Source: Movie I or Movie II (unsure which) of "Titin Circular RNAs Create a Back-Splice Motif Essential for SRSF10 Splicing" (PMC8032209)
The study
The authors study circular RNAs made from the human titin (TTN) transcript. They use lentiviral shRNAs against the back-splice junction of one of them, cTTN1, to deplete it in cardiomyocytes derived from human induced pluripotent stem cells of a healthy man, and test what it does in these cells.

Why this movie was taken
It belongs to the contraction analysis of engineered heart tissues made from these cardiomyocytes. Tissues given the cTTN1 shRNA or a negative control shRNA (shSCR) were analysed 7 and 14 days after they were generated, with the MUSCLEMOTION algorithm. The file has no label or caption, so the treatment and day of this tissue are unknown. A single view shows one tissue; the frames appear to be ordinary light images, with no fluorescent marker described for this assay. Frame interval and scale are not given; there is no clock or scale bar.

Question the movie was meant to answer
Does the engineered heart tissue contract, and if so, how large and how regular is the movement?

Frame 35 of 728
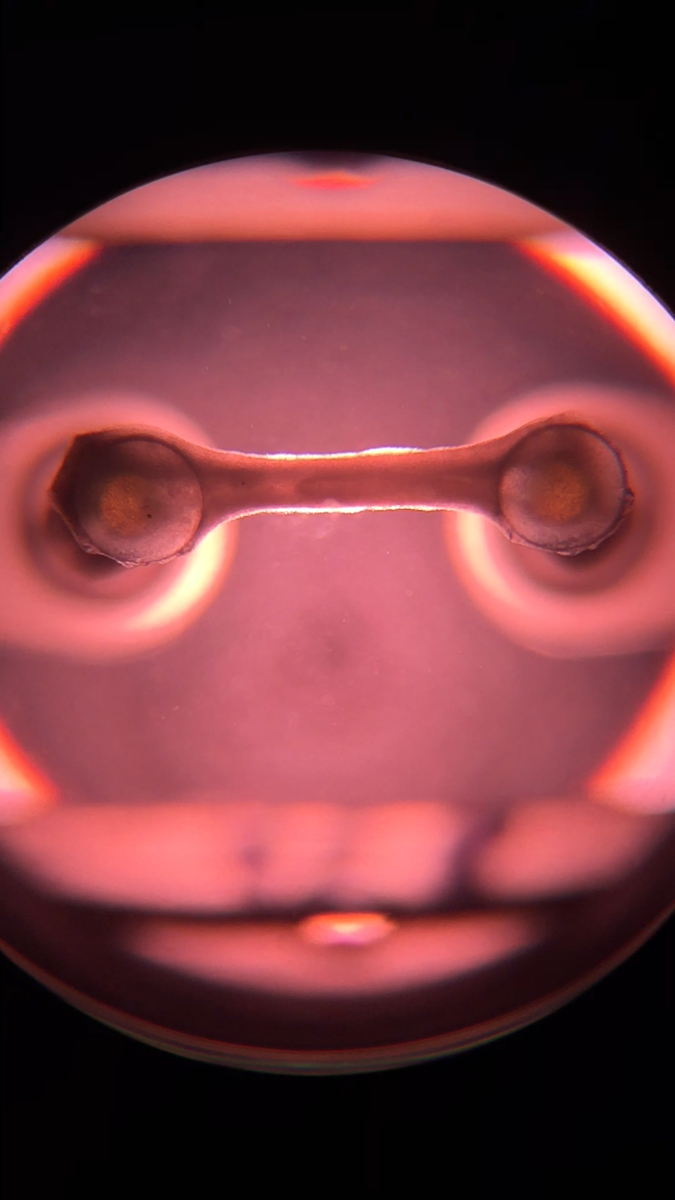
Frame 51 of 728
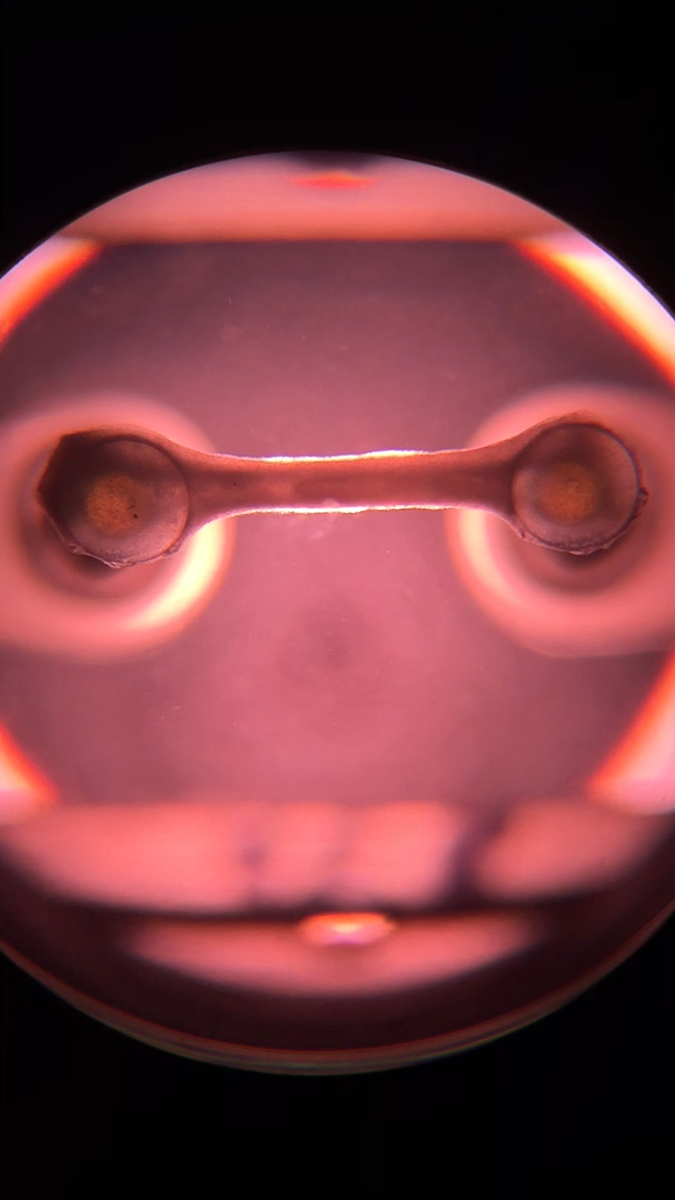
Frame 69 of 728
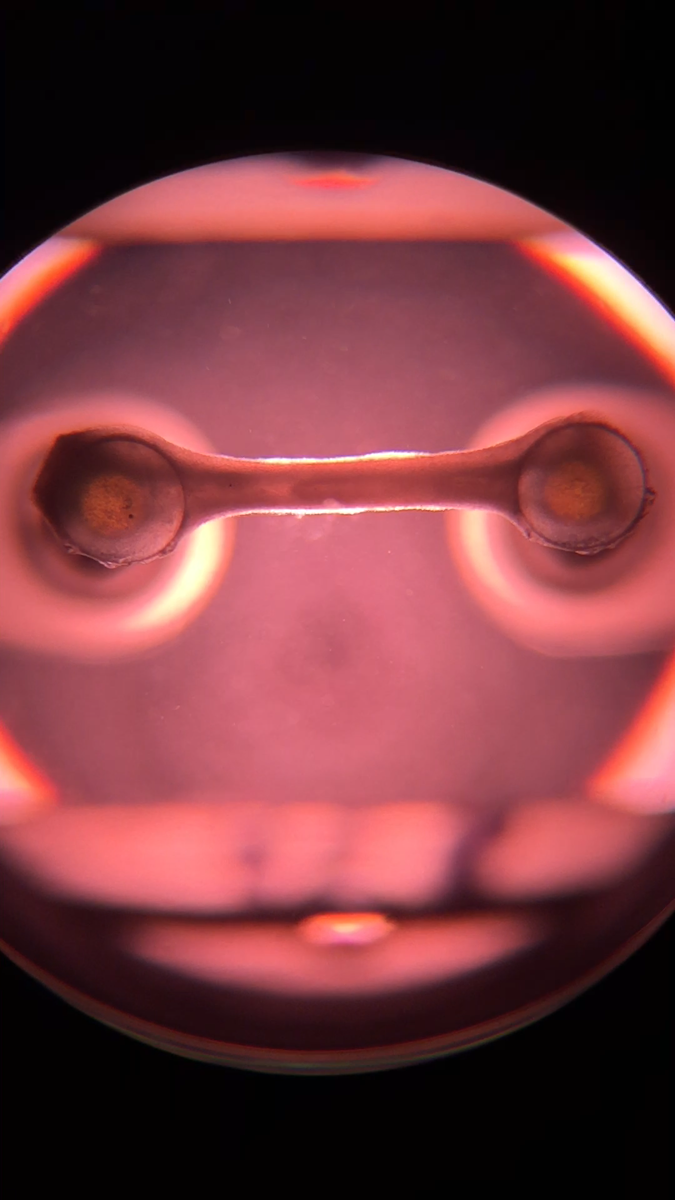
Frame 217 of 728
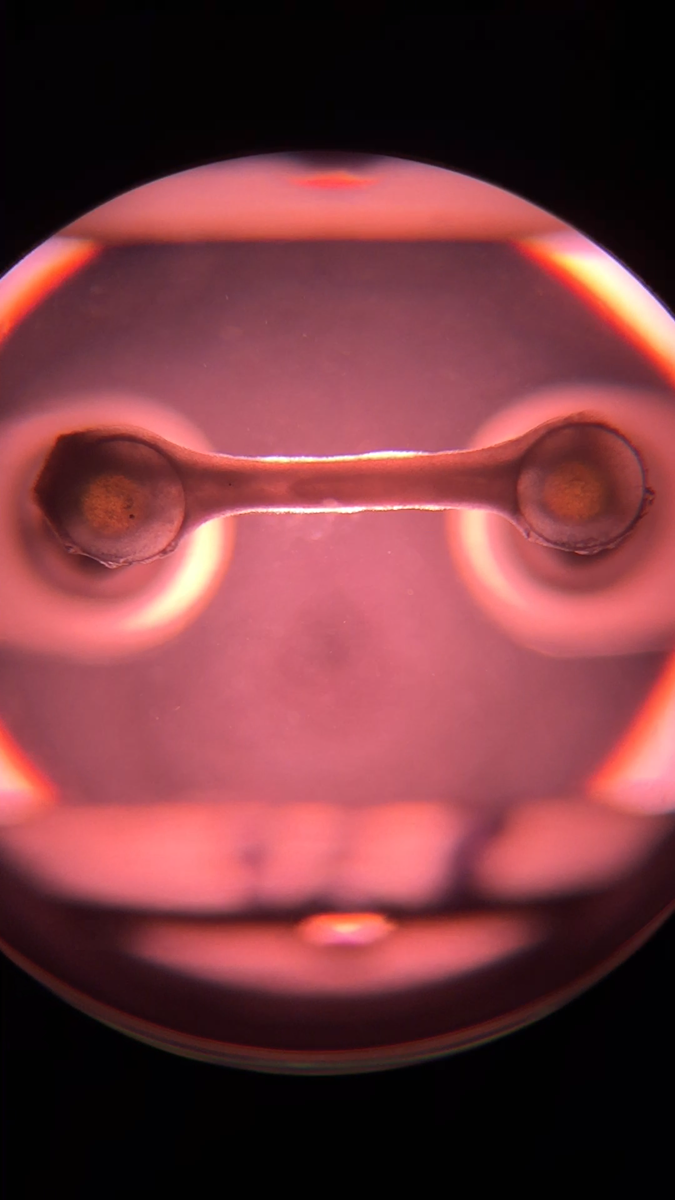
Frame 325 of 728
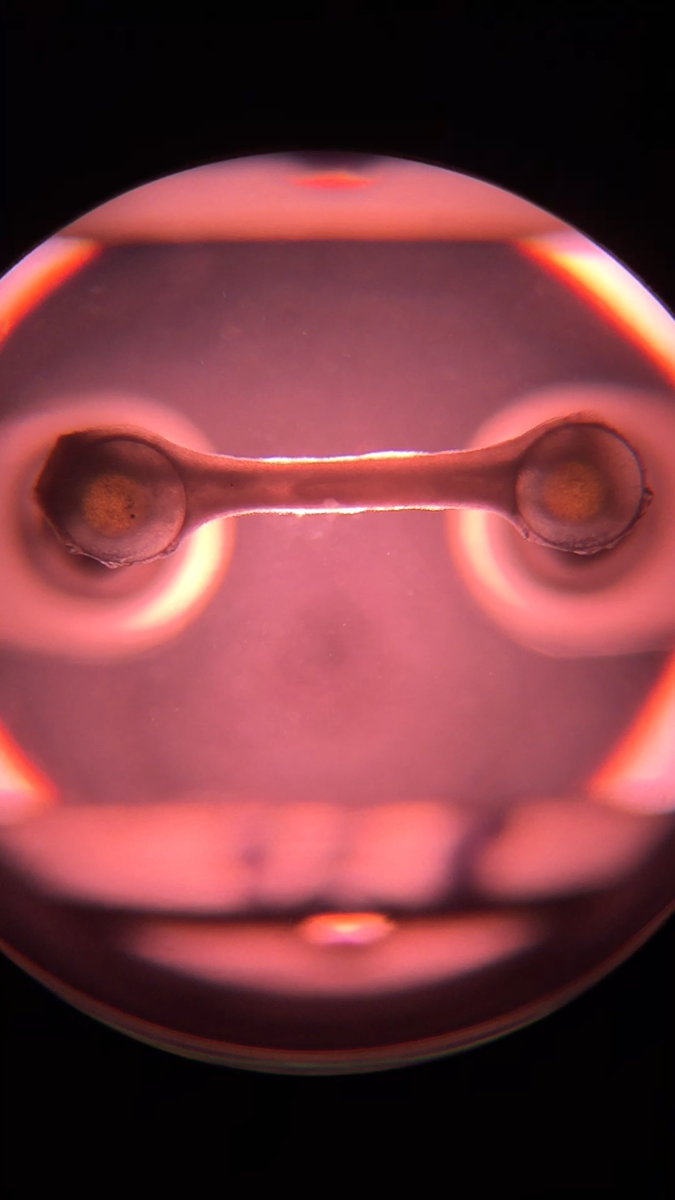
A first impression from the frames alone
Beat intervals may form a sawtooth: runs that lengthen step by step, then drop abruptly. The onsets in the notes (20, 91, 151, 217, 293, 349, 416, 488, 570, 641) give intervals of 71, 60, 66, 76, 56, 67, 72, 82, 71 and at least 86 frames. They do not look like plain scatter. They rise 60-66-76, drop to 56, rise 56-67-72-82, drop to 71, then rise to at least 86. The peak times give the same order, so onset-reading error does not create it. The kymograph shows the same uneven dark rest blocks between gaps of similar width. A single pacemaker with random noise need not do this. Possible causes are two competing foci, where the slower-firing site is periodically pre-empted by an earlier beat; conduction delay that grows and resets, as in a Wenckebach sequence; or a slow rise and reset in ion or calcium balance. The notes described only variability. Ten intervals are few, so chance is a serious alternative.

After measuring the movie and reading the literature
Uneven heartbeats: sawtooth unproven, one beat moves differently
One lab-grown heart tissue beats at uneven intervals whose order cannot be told from chance; in this tissue, though not in the second one filmed, beats after shorter rests are slightly weaker, and one beat of ten moves the strand in a different pattern.

The claim that rest periods lengthen step by step and then drop abruptly is not supported beyond chance, and the recording that could settle it, hundreds of beats with voltage imaging, does not exist here.

The movie shows one strand of human heart muscle cells between two flexible posts, beating ten times. The first reader's timings are right: nine intervals of 71, 60, 65, 76, 57, 67, 73, 82 and 70 frames, with the same ups and downs at every landmark. Yet three falls in eight changes occur in 28% of shuffles, and successive intervals are uncorrelated. The second movie is similar with smaller swings (P=0.059; pooled two-sided 0.058). A third published trace, read by eye, sits at chance. A weak tendency remains possible.

The mechanisms offered do less well. A Wenckebach-type delay should grow within each run; it does not, although late shortening on the right comes later after short rests. If early beats came from a rival site, they should start differently; none of the three beats that end a run does.

Two further features are seen. In nine interval-beat pairs, a shorter rest goes with a slightly weaker and slower beat (rho 0.92, permutation p=0.0016, amplitude range under 7%). Against generality, it is absent in the second movie (rho 0.10) and in the two middle segments of this strand. Sinoatrial tissue filmed in the same way gives mostly positive links with exceptions.

Second, nine of ten beats begin with a 2.3-3.0 px leftward tug of the centre; beat 5 has 0.8 px. This holds in every colour and image band, and when beats are matched by shortening. Its right segment also shortens early. The left post still leads, so the spread is not simply reversed: a second site, a fused beat, or a more even spread would each fit. It is a single event, picked after the fact. Switching origins are well described in mouse cell layers.

The paper appears to plot this recording: at 60 frames per second, nine peak times match the day-7 control trace in Supplemental Figure VII, small sixth beat included, and the second movie matches day-7 cTTN1 depletion. The passages read treat amplitude and speed, not rhythm. If that match is right, the unevenness occurs in a control tissue, so it needs no cTTN1 loss; one tissue per treatment allows no comparison. I rate the sawtooth unproven and the rest a modest new case of known behaviour.

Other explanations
Needed and not possible from this file: voltage or calcium maps, and a long recording.
1. Two competing foci setting the intervals (about 0.12). FOR: 1 of 10 beats (beat 5) moves differently and the shortest interval follows it. AGAINST: 0 of 3 beats that end a run (beats 3, 6, 10) has the changed pattern (tug -2.69, -2.25, -2.98 px); beat 9, after the longest interval, is also usual. For beat 5 alone: second site or fusion about 0.5; faster or more even spread from the usual site is the main alternative, since the left post still leads.
2. Wenckebach-type growing delay (about 0.03). AGAINST: post lag -0.55 to -0.75 frames at 10 px in all 10 beats; mid-right half-time does not grow within runs (7.4, 6.6, 5.5; then 7.1, 8.6, 7.4, 6.3). Not fully flat: that half-time varies from 5.5 to 8.6 and the rightmost 90% time is later after short rests (rho -0.80), which suggests late recruitment without step-by-step growth. A hidden exit block is not excluded.
3. Slow ionic or calcium rise and reset (about 0.1). FOR: few falls in two movies. AGAINST: not significant here; day-14 trace at chance; amplitude does not predict the next interval (rho -0.20).
4. Artefact (under 0.02 for intervals; about 0.05 for beat 5). AGAINST: no repeated frames; the authors' time-stamped trace shows the same beats. A compression keyframe seems to fall at 301, but beat 7 has one at the same phase (421) and keeps the tug. Only every second frame was decoded.

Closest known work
NEAREST, PMC9541716 (opened): murine ventricular cultures on electrode arrays; site of origin switches abruptly, and larger intervals go with larger changes of activation pattern. Same: irregular spontaneous beats, occasional changed pattern. Differs: electrical maps, mouse monolayers, many beats. Left as new: only that one beat of ten in one human 3D strand shows a mechanical pattern that could reflect this.
PMC5968354 (opened): video of sinoatrial tissue; contraction strength and interval mostly positively correlated, with some weak or negative cases. Same as the link here, including that it does not hold in every tissue.
PMC4452796 (opened): rat monolayers, more initiation sites and unstable intervals on PDMS.
PMC6403385 (opened): human iPSC cardiomyocyte aggregates, long interval series, successive intervals positively correlated; no sawtooth in the passages read.
PMC13710728 (opened): human engineered heart tissue with voltage mapping, rate-dependent restitution and conduction slowing; paced or drug-treated.
PMC8178324 (opened): interval CV in clusters from video.
PMC6773847 (not opened; seen): beat rate variability in human stem cell cardiomyocytes.

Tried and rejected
Interval-amplitude link as a general property: retested in s003 with windowed tracking and not found (rho 0.10). Beat 5 as a timing-alignment effect: rejected, it persists when matched by shortening. Centre tug against preceding interval: rho -0.28, p=0.46; -0.67, p=0.07 without beat 5. Amplitude against next interval: -0.20 here, -0.31 in s003, neither significant. My first report gave about 4 of 7 falls for the day-14 trace; counting complete plotted peaks gives 3 of 6. It also called the conduction delay flat; part of it varies. First script failed; whole-profile tracking underestimated left post travel (9 against 19 px); a clipped windowed run was discarded; gradient tracking of s003 was replaced. Searches showed no paper on sawtooth or Wenckebach intervals in such tissue, which is not proof of absence.

